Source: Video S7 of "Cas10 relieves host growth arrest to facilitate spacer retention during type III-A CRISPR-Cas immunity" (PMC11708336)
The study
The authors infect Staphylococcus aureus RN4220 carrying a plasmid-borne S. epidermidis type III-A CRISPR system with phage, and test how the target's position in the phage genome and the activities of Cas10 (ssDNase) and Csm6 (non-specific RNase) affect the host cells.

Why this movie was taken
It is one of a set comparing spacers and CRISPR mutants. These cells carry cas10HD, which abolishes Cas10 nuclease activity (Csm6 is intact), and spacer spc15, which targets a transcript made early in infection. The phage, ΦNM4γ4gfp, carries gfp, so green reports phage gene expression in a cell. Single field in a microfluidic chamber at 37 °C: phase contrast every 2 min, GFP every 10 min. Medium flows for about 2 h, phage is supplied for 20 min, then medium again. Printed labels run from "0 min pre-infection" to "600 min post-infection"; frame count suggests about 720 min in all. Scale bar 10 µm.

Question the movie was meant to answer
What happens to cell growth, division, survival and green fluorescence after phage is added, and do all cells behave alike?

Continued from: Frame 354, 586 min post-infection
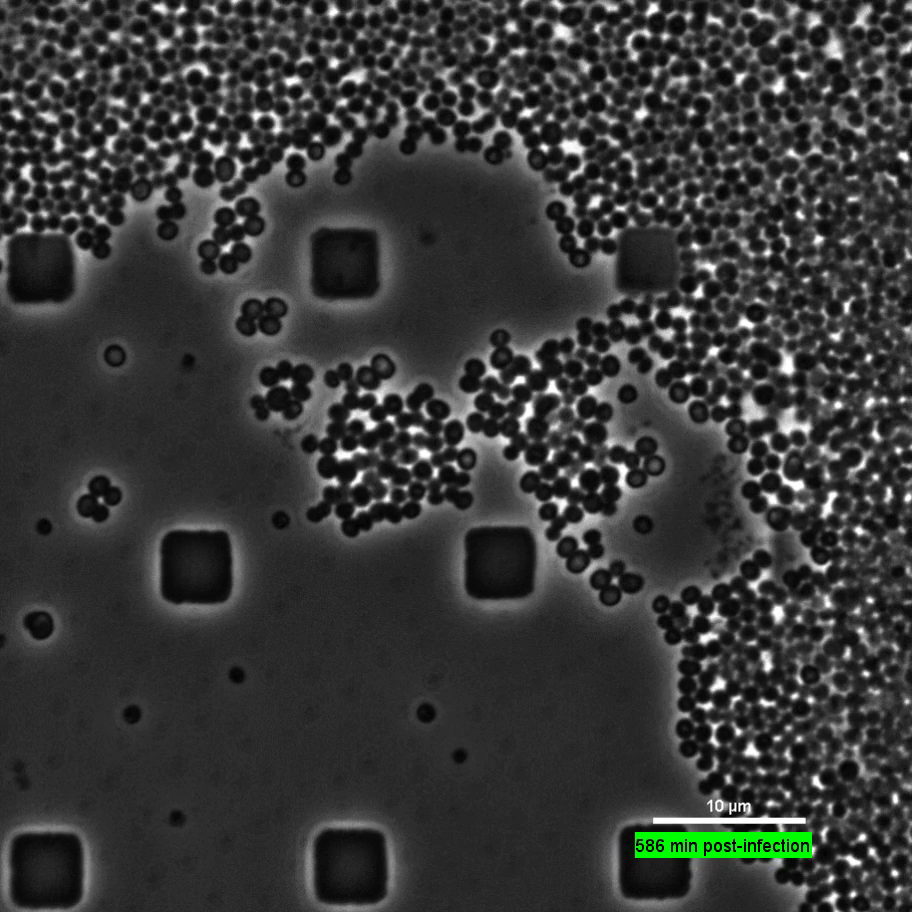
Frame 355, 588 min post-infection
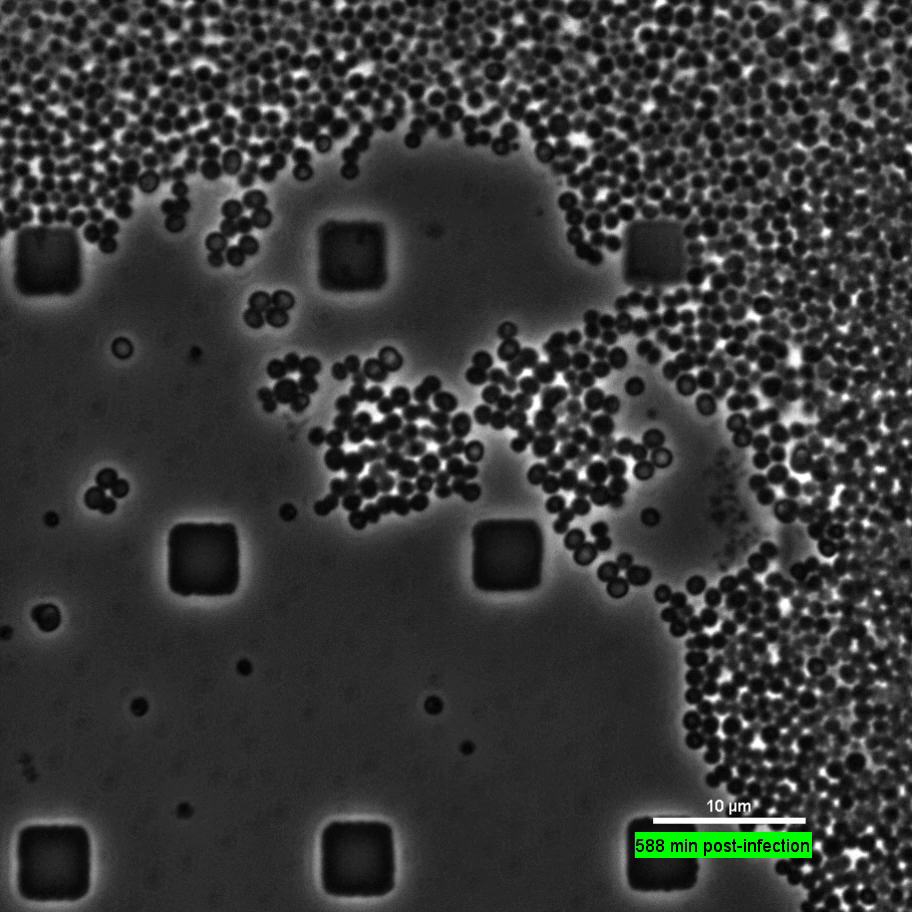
Division continues at the growing edge. In the small tongue of cells beside the upper right pillar, the round coccus at the tip becomes a two-lobed pair within two minutes, while its neighbours keep their places relative to the pillar. Its daughters probably popped apart along a septum finished earlier, as in the splits before phage, so this lineage still completes the cell cycle nearly ten hours after exposure. Before splitting it had a paler centre, so a pale interior alone does not mark an arrested cell, and my use of that feature should carry more caution. The large right-hand colony also lets a few cells slip about 0.5 µm into the open gap facing the debris, probably under pressure from growth behind them.

The lone coccus, the enlarged pale cells and the foursomes keep the same members, but two minutes cannot test their arrest. The joint shift of cells and pillars is drift. No GFP or lysis is visible.

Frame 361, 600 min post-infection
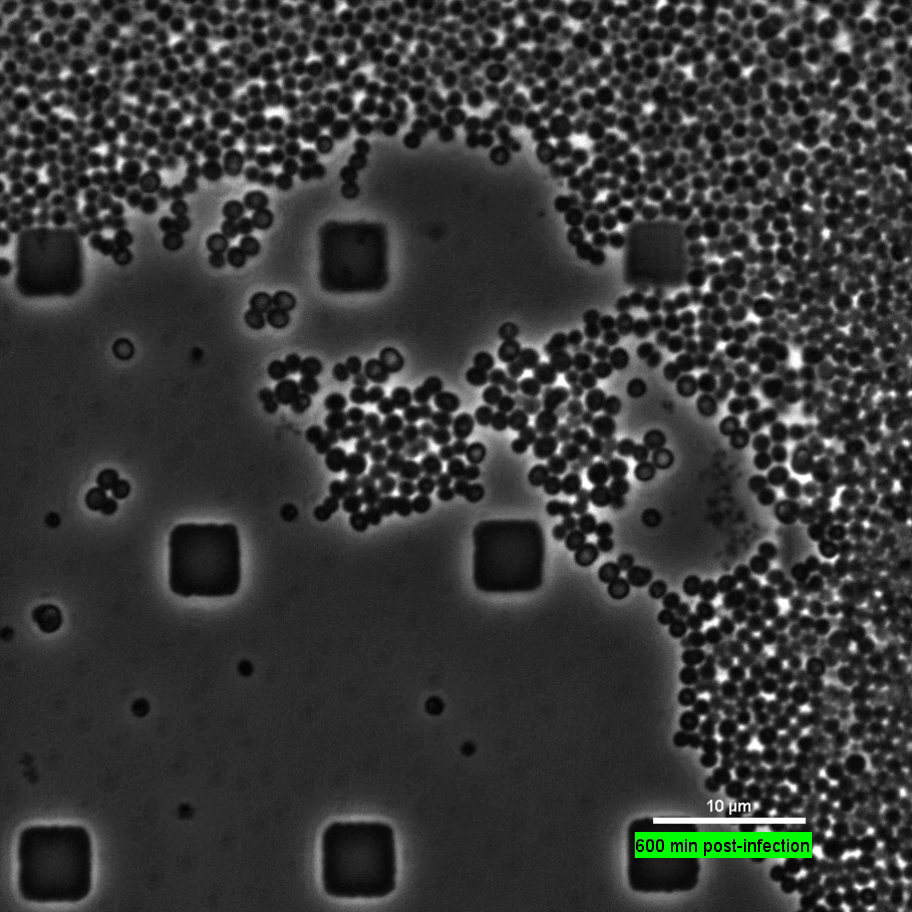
The growing lineages are still advancing around the arrested cells as the movie ends. The upper-left part of the front moves about 1 µm, and a cell appears beyond its pillar. The wall colony edges outward and nearly touches the enlarged cells near the central pillar. A short chain on the upper front folds against the margin by about 594 min, then hangs free again at 600 min. Its cells probably stay hinged at incompletely split walls, with flow or pressure swinging them. The new doublet beside the upper right pillar persists, and a second coccus in the same tongue splits at about 598 min, so this lineage is cycling.

The isolated foursomes and singles still add no cells. Over ten hours, then, cells diverged: many infected ones probably entered a lasting, mostly intact arrest through Csm6, while a minority kept or resumed dividing and repopulated the chamber. GFP stayed rare and transient. Of the three positive cells, one collapsed after hours of expression, one faded while staying whole, and one drifted out of view, and none visibly passed phage to its neighbours. This fits RNA cleavage restraining phage without Cas10 DNase activity. The movie cannot show whether arrested cells still hold phage DNA, remain viable, or whether dividers were ever infected.

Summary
In these staphylococci, Cas10-Csm recognises an early phage transcript and should activate Csm6, which degrades host and phage RNA, while cas10HD leaves phage DNA uncut. Before phage, active cocci divided asynchronously, usually every 50–80 min and at fastest about 40, and stayed attached as pairs, foursomes and clusters, while some singles never divided. Division slowed during the 20 min phage supply and had nearly stopped by 34 min post-infection. Most groups then stayed intact without adding members, which fits RNA depletion by Csm6, though RNA was not measured. GFP appeared in three cells: one beside the central pillar and one at the right edge from about 92–100 min, and an undivided upper-left single from about 124 min. The first collapsed at about 290 min, the second drifted out of view by about 250 min, and the third faded by about 342 min while staying whole. From about 188 min a minority of lineages visibly proliferated, first in the right-hand colony and the group left of the central pillar. Colonies merged by about 404 min, a front entered from outside the field at 470–500 min, and by 600 min dividers occupied much of the chamber around persistent arrested groups.

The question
The movie answers this partly. Cells do not behave alike: many stop dividing yet remain intact, while a minority keep or resume dividing and repopulate the chamber. Comparing 188, 442 and 600 min shows this best, with isolated foursomes unchanged beside expanding colonies; 72–108 min pre-infection gives the growth baseline. GFP is rare and transient (about 92–340 min). Death is rare but present: the GFP-positive coccus beside the central pillar collapses at about 290 min, and a never-dividing single shrinks abruptly at about 60 min; crowding could hide others. Companion movies support a Csm6 role: with the same spacer but mutant csm6, cells kept multiplying through the first 100 min. That strain keeps its Cas10 DNase, so it is not a perfect control. With cas10HD and spc47, many cells were GFP-positive by 20–34 min, so the early target does restrain phage expression here. The movie cannot show which cells were infected or whether dividers escaped phage, recovered, or lost a working CRISPR plasmid, as escapers do in related experiments (PMC10808066); intact outlines do not prove viability.

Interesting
1. Arrested groups contain enlarged, pale-centred cocci, notably the cluster above the right-hand pillar (188–442 min). Wall growth may outlast septation, and the state may be reversible: one such coccus in a top foursome darkened again by about 398 min and divided by about 430 min. Confidence is low to moderate, since focus alters pallor. Fluorescent D-amino acids and FtsZ imaging would test it.

2. The group left of the central pillar grew from about six cells at 188 min to roughly twenty at 442 min, a doubling time of about 2.5 h, far slower than before phage. Either all members cycle slowly or a few divide among arrested siblings. The slow increase is fairly certain, its cause is not. Lineage tracking with labelled phage DNA could separate them.

3. An upper-left single coccus that had never divided showed GFP from about 124 to 340 min and stayed whole until dividers surrounded it. Non-dividing cells may still admit phage and make protein, perhaps sheltering its genome. The signal is clear, but its meaning rests on one cell. Time-lapse of sorted non-growing cells with a phage-DNA reporter, then regrowth, would test it.

